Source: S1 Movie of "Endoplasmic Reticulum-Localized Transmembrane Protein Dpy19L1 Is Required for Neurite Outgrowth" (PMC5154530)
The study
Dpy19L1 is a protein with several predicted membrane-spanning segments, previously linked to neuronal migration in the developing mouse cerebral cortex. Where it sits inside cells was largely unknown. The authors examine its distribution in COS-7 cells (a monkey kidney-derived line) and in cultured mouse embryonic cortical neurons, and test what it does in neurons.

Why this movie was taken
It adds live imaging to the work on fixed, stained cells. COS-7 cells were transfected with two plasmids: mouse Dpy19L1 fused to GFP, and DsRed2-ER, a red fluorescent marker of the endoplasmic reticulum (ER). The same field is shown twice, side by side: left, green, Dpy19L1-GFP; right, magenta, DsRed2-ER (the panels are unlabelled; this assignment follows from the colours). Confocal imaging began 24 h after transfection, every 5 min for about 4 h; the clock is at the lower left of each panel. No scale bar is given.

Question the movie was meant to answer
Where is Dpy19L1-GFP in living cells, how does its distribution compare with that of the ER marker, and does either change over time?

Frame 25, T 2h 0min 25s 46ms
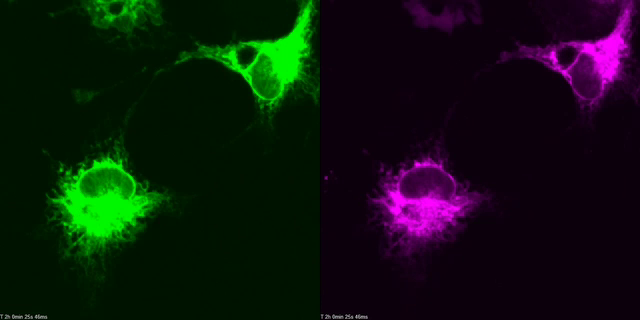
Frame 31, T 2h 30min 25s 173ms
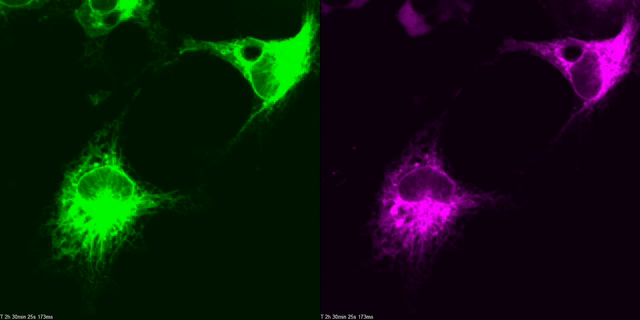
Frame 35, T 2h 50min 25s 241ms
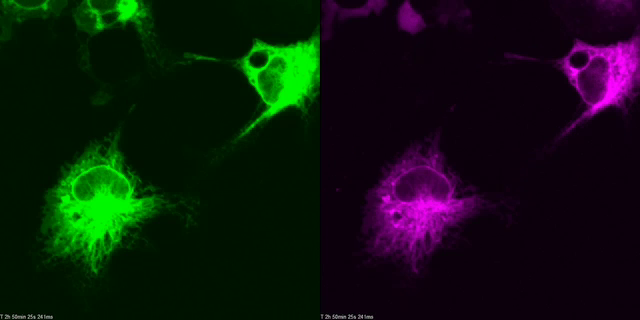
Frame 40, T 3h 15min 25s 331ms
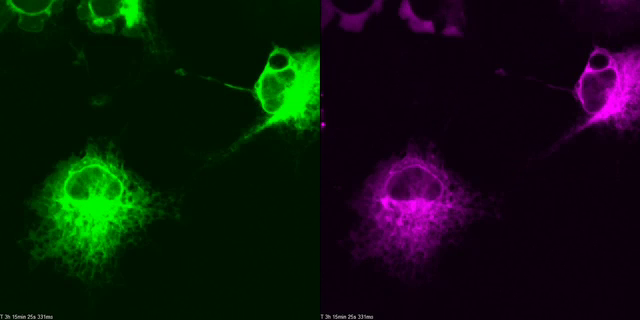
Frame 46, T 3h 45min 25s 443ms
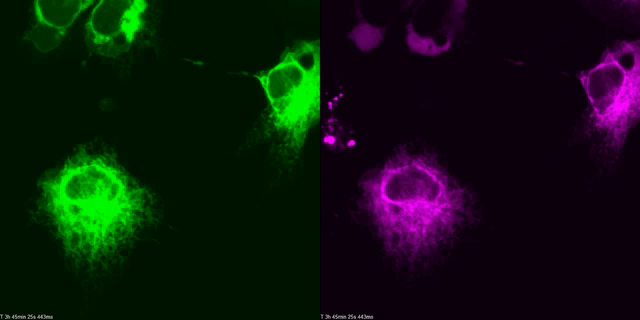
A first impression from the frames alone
Membrane protein and ER marker occupy largely complementary regions in two neighbouring cells. Seen: from about 1h40 in the third cell, and later in its neighbour, DsRed2-ER forms smooth, sharply bounded patches or crescents beside the nucleus. Dpy19L1-GFP is strong in nuclear rims and lace but faint in these patches. The patches change shape over many frames, and the last one elongates on a neck. This is the clearest exception to the co-localisation in the main cells. Known: DsRed2-ER is typically luminal, whereas Dpy19L1 spans the membrane. Inference: the patches could be a hugely dilated cisterna or perinuclear space, a luminal inclusion, or a bleb holding mislocalised marker. The weak GFP edge argues against simple swelling. Two adjacent cells sharing the state could be sisters or could be sharing a stress response.

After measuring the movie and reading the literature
Red ER-marker pockets beside two nuclei
In two of the four transfected cells followed in this movie, the red marker that fills the inside of the endoplasmic reticulum (ER) forms large smooth pockets beside the nucleus where the green membrane protein is weak; a swollen ER compartment is the likeliest explanation, but the green border that this should show was found in only a few frames.

What the file cannot settle comes first. A Z-stack, FRAP, a membrane dye and a marker-only control are missing, and the one test of a membrane border that could be run was mostly negative.

The observation itself holds. In 2 of the 4 transfected cells followed, a smooth, sharply edged pocket of DsRed2-ER lies beside the nucleus and Dpy19L1-GFP is weak in it. From frame 25 on, red-green correlation has a median of 0.11 and 0.01 in the regions of these two cells, against 0.91-0.96 in the two main cells. The merged S2 movie is the same recording. Registration error is 0.4 px, and bright red debris has no green.

If each pocket is a swollen ER sac, the membrane protein should outline it. An outer green peak appeared in only 2 of 29 frames in the right cell and 2 of 16 in the left, while a similar test finds the nuclear rim clearly in nearly every frame. Green inside the left pocket, though above background, is about as strong as in the nucleus, so it need not be pocket membrane. The first reader was right that the green edge is weak. I still think this does not exclude swelling: one membrane is much less material than a nuclear rim. But I did not test the measurement on a known single membrane.

Other evidence favours an ER compartment. Red follows the nuclear rim and a neck in frame 48. In the right cell, green ER network lies outside the pocket in 29 of 29 frames, with little red except in frames 38-43, where a second red fragment lies in the measured zone. That cell has little red per green in its network (mostly 0.08-0.12) and in its dense mass (0.08-0.16), against 0.58-0.80 in the lower cell's network. So red is not specially shut out of one structure; low marker plus thin tubules could suffice, which is inference. In the left cell little network is visible outside the pocket late on, and a bleb or leaked marker remains open there.

I give a dilated cisterna about 55% and a bleb or leak about 27%. Cause is untested, and whether the two cells are sisters is unknown.

The paper calls the two proteins coincident; Fig 1D, the only figure of this experiment, shows no pockets. It mentions possible toxicity at 48 h. The nearest paper opened shows drug-induced ER dilation with lumen and membrane labels. What is left as new is two unexplained cells, useful as a caution about 'coincident'.

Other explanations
1. Bleb or DsRed leaked or left in the cytosol of a damaged, rounded cell: about 27%. For: no consistent green border; in the left cell little network is seen outside the pocket late on (0-33 px in frames 42-48); elongation on a neck; red excluded from nucleus. Against: in the right cell, network lies outside the pocket with little red.
2. Active separation of lumen from Dpy19L1-rich membrane (OSER-like stacks): about 8%. For: dense GFP mass with R/G 0.08-0.16. Against: ordinary network in that cell has the same low ratio.
3. Luminal inclusion, which would not need a GFP-rich boundary: about 6%. For: flat red, weak green border. Against: changes shape readily; no FRAP.
4. Out-of-focus or overlying cell, registration, bleed-through: about 4%. Against: sharp edges, persistence, 0.4 px registration, debris control.

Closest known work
Nearest: PMC6385239 (passages read): dilated ER shown by YFP-ER in the lumen and GFP-Sec61beta around the vacuoles under gambogic acid. Same: ER swelling seen with lumen and membrane labels. Differs: drug-induced, clear membrane ring, labels in separate cells.
PMC8026990 (passages read): ER whorls recruit Sec61beta but not luminal calreticulin/KDEL markers. Same: separation of membrane and luminal labels. Differs: no giant luminal pocket.
PMC10264389 (passages read): outer nuclear membrane swelling to about 120 nm; far smaller.
PMC2737311, PMC8430881 (passages read): OSER stacks from over-expressed ER membrane proteins. PMC7804115, PMC3817238 (passages read): no such pockets in passages read.
Left as new: only that 2 cells co-expressing Dpy19L1-GFP and DsRed2-ER show it. Ten searches found no earlier report with this protein.

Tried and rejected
Green border of the pockets: tested, mostly not found (2/29, 2/16 frames), although line profiles at frames 31 and 37 show one; I withdraw 'bounded by Dpy19L1-GFP membrane' as a shown fact. Bleed-through: rejected. Misregistration: rejected. Selective red exclusion from the GFP-dense mass: not supported. Pocket growth: not claimed, because the cells enter from off screen and focus is unknown.

